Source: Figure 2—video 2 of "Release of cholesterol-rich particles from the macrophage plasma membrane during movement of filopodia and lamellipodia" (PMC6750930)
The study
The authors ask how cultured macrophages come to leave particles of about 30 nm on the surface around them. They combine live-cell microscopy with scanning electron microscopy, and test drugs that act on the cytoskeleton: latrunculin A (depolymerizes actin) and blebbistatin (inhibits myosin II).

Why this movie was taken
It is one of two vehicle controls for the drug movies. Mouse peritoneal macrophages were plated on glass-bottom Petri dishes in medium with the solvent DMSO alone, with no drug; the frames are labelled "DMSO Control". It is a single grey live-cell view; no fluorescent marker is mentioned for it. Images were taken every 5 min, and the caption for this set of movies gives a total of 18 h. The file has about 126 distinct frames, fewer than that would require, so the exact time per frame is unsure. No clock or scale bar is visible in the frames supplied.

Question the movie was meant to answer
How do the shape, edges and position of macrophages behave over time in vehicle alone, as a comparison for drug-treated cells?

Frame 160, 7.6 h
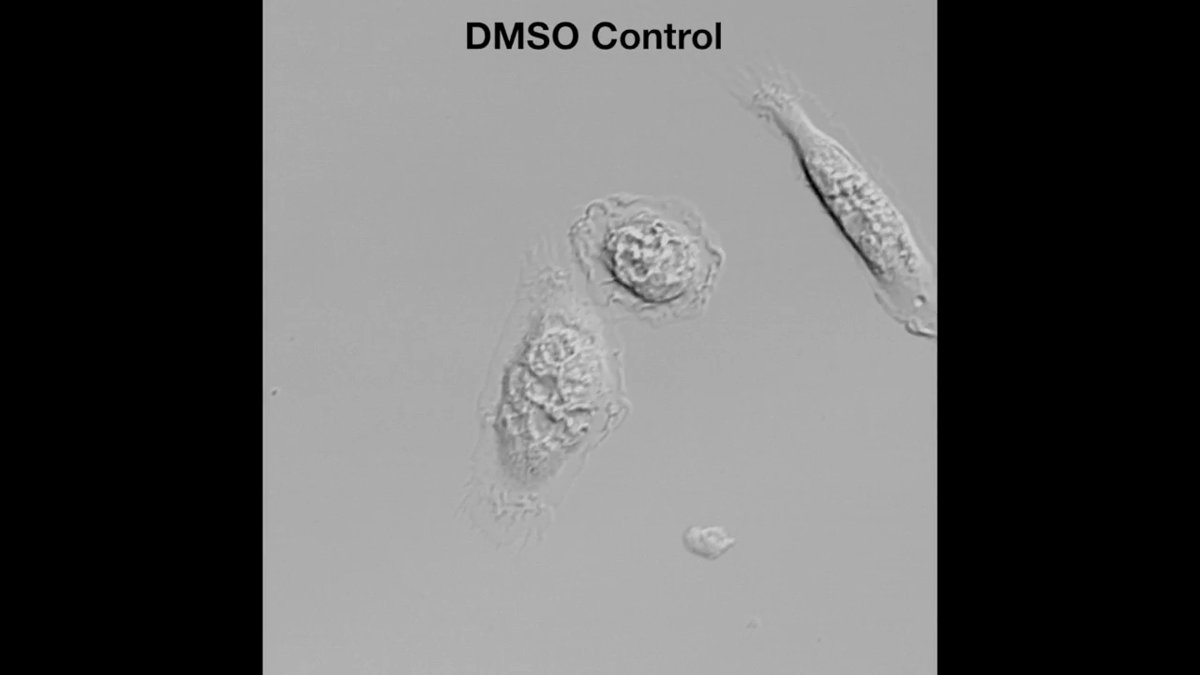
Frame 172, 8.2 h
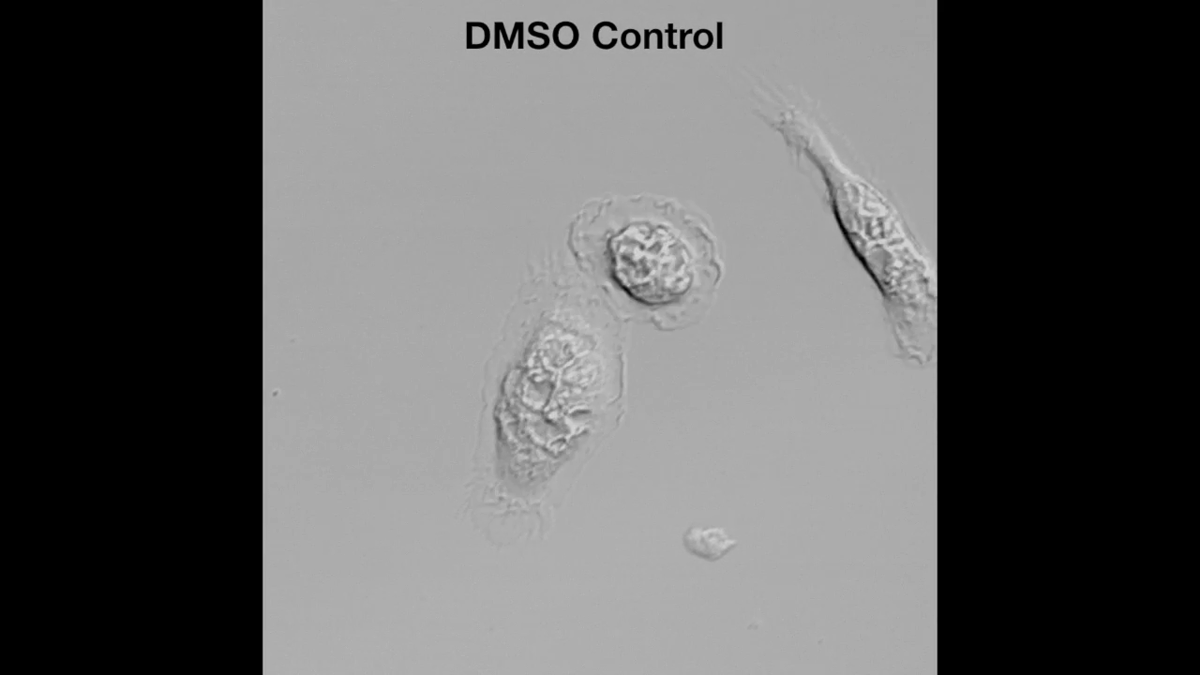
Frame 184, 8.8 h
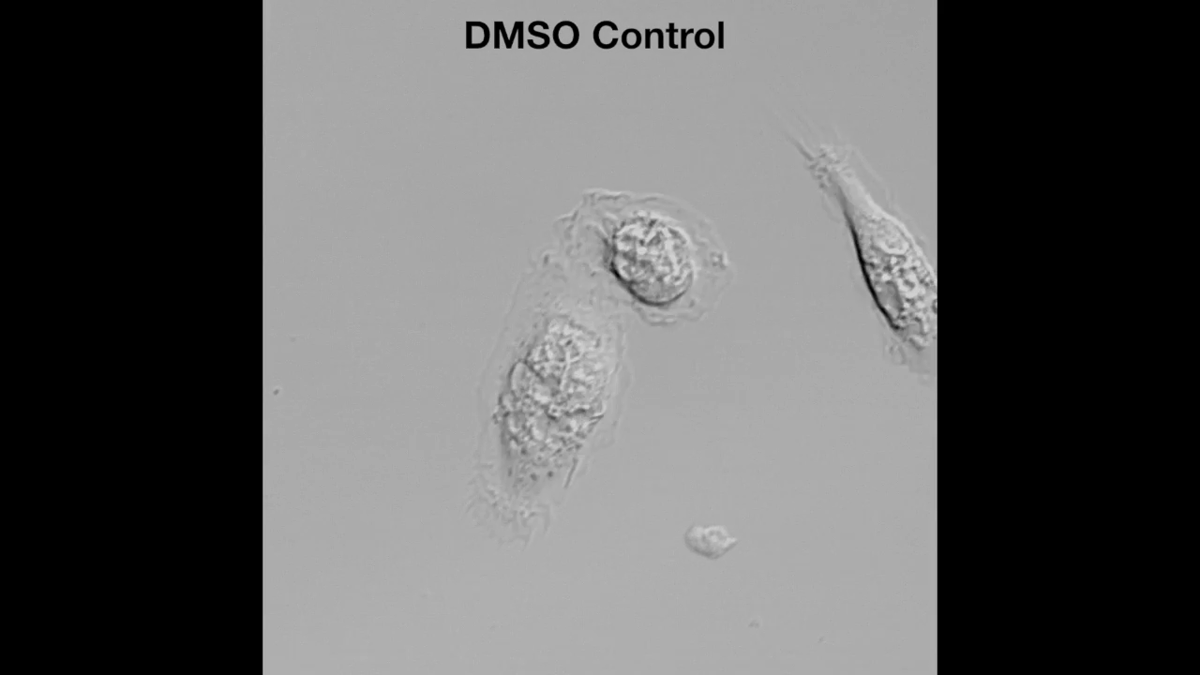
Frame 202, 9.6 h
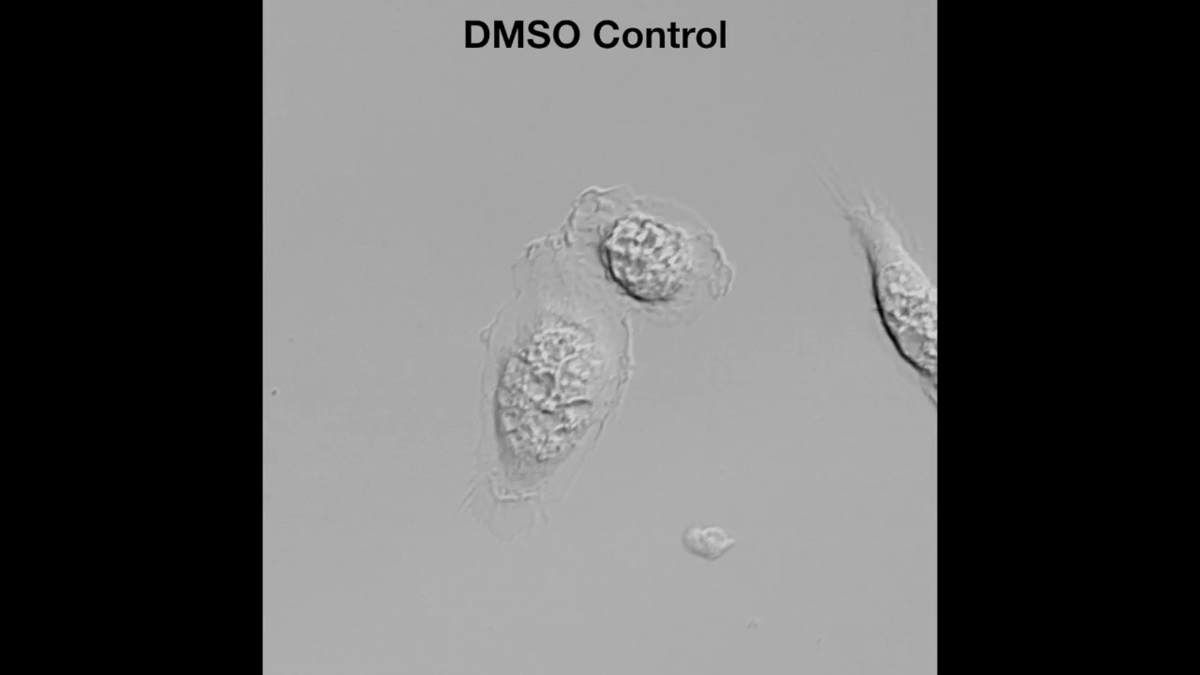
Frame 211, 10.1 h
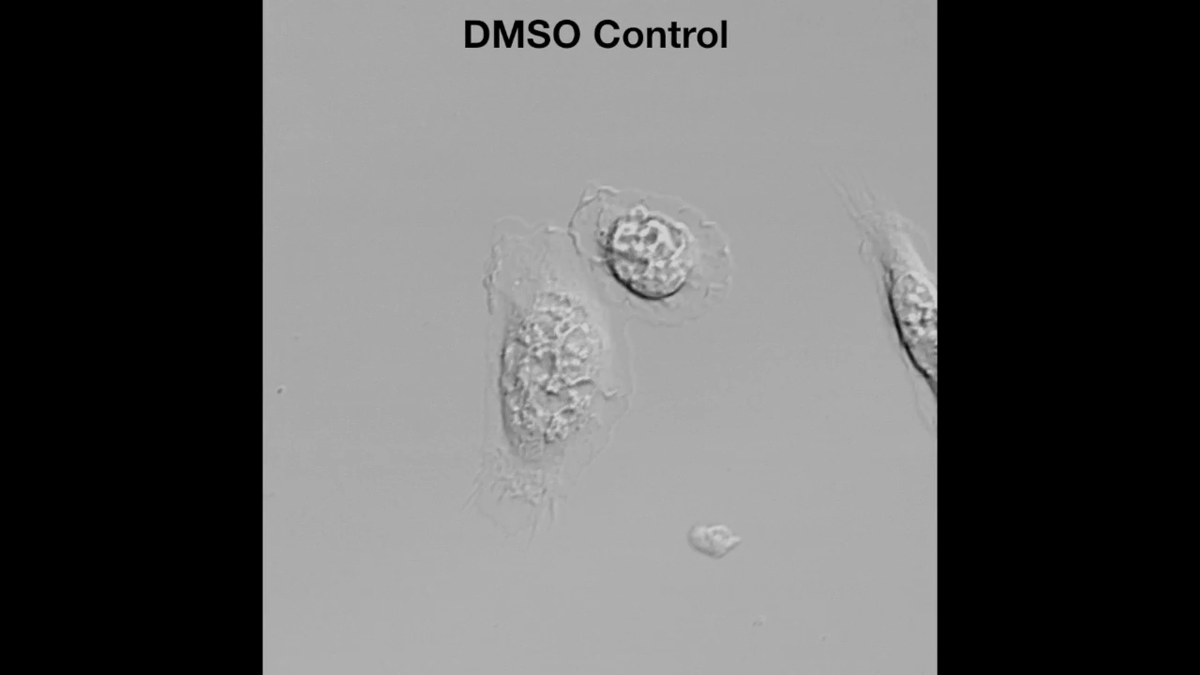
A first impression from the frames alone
Tether lifetime may be set by how far the rear has moved, not by elapsed time. Seen: from about 7.6 to 10.8 h the third macrophage's rear slips forward, yet its visible strands keep a broadly similar length. Their far ends shift along with the rear, and no long visible trail stays on the ground it crossed. The lower macrophage's stationary rear keeps streaks in nearly the same place for hours, and these shorten or fade mainly once that rear moves (about 12-18 h). Established: retraction fibres are membrane tethers held at adhesions. Inference: tethers fail, thin or are reeled in beyond a limiting length or tension, so the ground behind a moving rear would be where membrane remnants, perhaps the ~30 nm particles, are left. The earlier notes treated persistence and fading mainly as a matter of time.

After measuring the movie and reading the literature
Macrophage tail strands vary little with speed
In one film, the visible strands behind two crawling macrophages were only about 1.2 to 1.4 times longer behind a fast rear than behind a nearly still one, so ground behind the slow rear kept its strands several times longer; why is untested.

The cause cannot be tested in this movie: there is no membrane label, no force measurement and no electron micrograph of these cells. What follows concerns visible strands in two cells, plus one cell of a second control movie.

When a macrophage pulls its rear forward it draws out thin strands stuck to the glass. The first reader proposed that they last until the rear has moved a certain distance, not for a certain time.

The movie has 126 distinct images. After removing stage jitter the strands are plain in both moving cells.

The comparison holds in narrowed form. The third cell's rear moves about 10 px per image and its strand zone averages 40 px. The lower cell's rear moves about 0-5 px per image in five phases, with 31-45 px. Across thresholds, strands behind the fast rear are 1.2-1.4 times those behind the slow one, for about tenfold speed. Ground is cleared 7-14 images after the fast rear passes and 55-68 after the slow one. One streak stayed about 27 images behind the slow rear; most lasted 4-5 during fast retraction. The third cell's vacated path averages to empty glass.

Several measurements count against a strict rule. Within this film length still tends to rise with speed (rank correlation about +0.2 to +0.8 over six phases); the pooled values near zero come from adding the other film's cell, whose strands are shorter. Image-by-image correlations change sign with threshold. Some streaks persisted longer while the rear moved. Patch correlations fall similarly in both cells, though ruffling contaminates them.

Two details of the note are wrong. In the third cell the far ends held or crept while strands stretched from 74 to 114 px, and at another time advanced about 90-110 px in 6-8 images. The lower cell's streaks first lengthened when its rear moved; earlier they were short streaks on a thin lamella, perhaps renewed.

Contrast fades smoothly into background, so the measured end may be where a tapering fibre becomes invisible; the source SEM of another DMSO cell shows long thin strands. Rear advance may also wait for adhesions to let go.

The passages and two figures read in the source paper describe torn-away membrane but no strand kinetics; Figures 3-10 and the figure supplements were not opened. A review attributes more migrasomes in faster fibroblasts to longer fibres. What remains new is the small size of the change in two macrophages.

Verdict: distance describes these two cells better than one fixed lifetime. A mechanical limit and any link to particles are untested.

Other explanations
(1) Visibility limit (0.4): fibres taper below the contrast of compressed video. For: smooth decay, threshold dependence, long thin strands in source Figure 2B SEM of another DMSO cell. Against: stretch and burst of the tip front in 1 cell; about 50 averaged later images show nothing. Averaging cannot exclude very thin fibres.
(2) Reversed cause (0.25): the rear advances only as adhesions release, tying tip to rear without a length limit. Not separable here.
(3) One fixed lifetime (0.1): predicts length proportional to speed; measured rise is 1.2-1.4 fold for about tenfold speed. For: similar patch decorrelation, though those boxes include ruffling and compression noise; positive length-speed trend in the main film. Lifetimes that shorten as strands are loaded remain possible.
(4) Slow-rear streaks are renewed filopodia or lamella edges rather than old fibres (0.3, not exclusive): a rim is present at u30 and u70. This weakens the slow-versus-fast comparison, on which the finding rests.
(5) Compression or jitter artefact (0.05): the noisier image u60 does not account for retreat continuing to u65.

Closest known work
Nearest: PMC11473597 (migrasome review, passages opened). It reports that fibroblasts moving faster and straighter make more migrasomes, attributed to longer retraction fibres (Fan et al. 2022, not opened), and that fibres break into 50-250 nm retractosomes within minutes. Same: fibres behind a moving rear, with length tied to movement; the weak positive trend in this film agrees in direction. Left as new: the small size of the length change across about tenfold speed in two macrophages, and the resulting spread of ground lifetimes.
PMC7617726 (review, passages opened): fibres degrade or bead after breaking; no length limit in passages read.
PMC6750930 (source, passages opened): torn-away membrane, no strand kinetics seen.
PMC9950420 (abstract only): membrane tension and swellings on fibres; different measurement.

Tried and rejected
Pooled kymograph with fixed threshold: erratic tips. Patch correlation as lifetime: counts against my reading but is diluted by ruffling and noise. A sharp edge at u60 as keyframe artefact: strands are visible before and after and retreat continues. Faint arcs in the whole-movie median as a lasting trail: absent in later-frame averages. 'Length unrelated to speed', my earlier wording: dropped, because the main film alone shows a weak positive trend. Seven searches gave no direct test among the listed results.

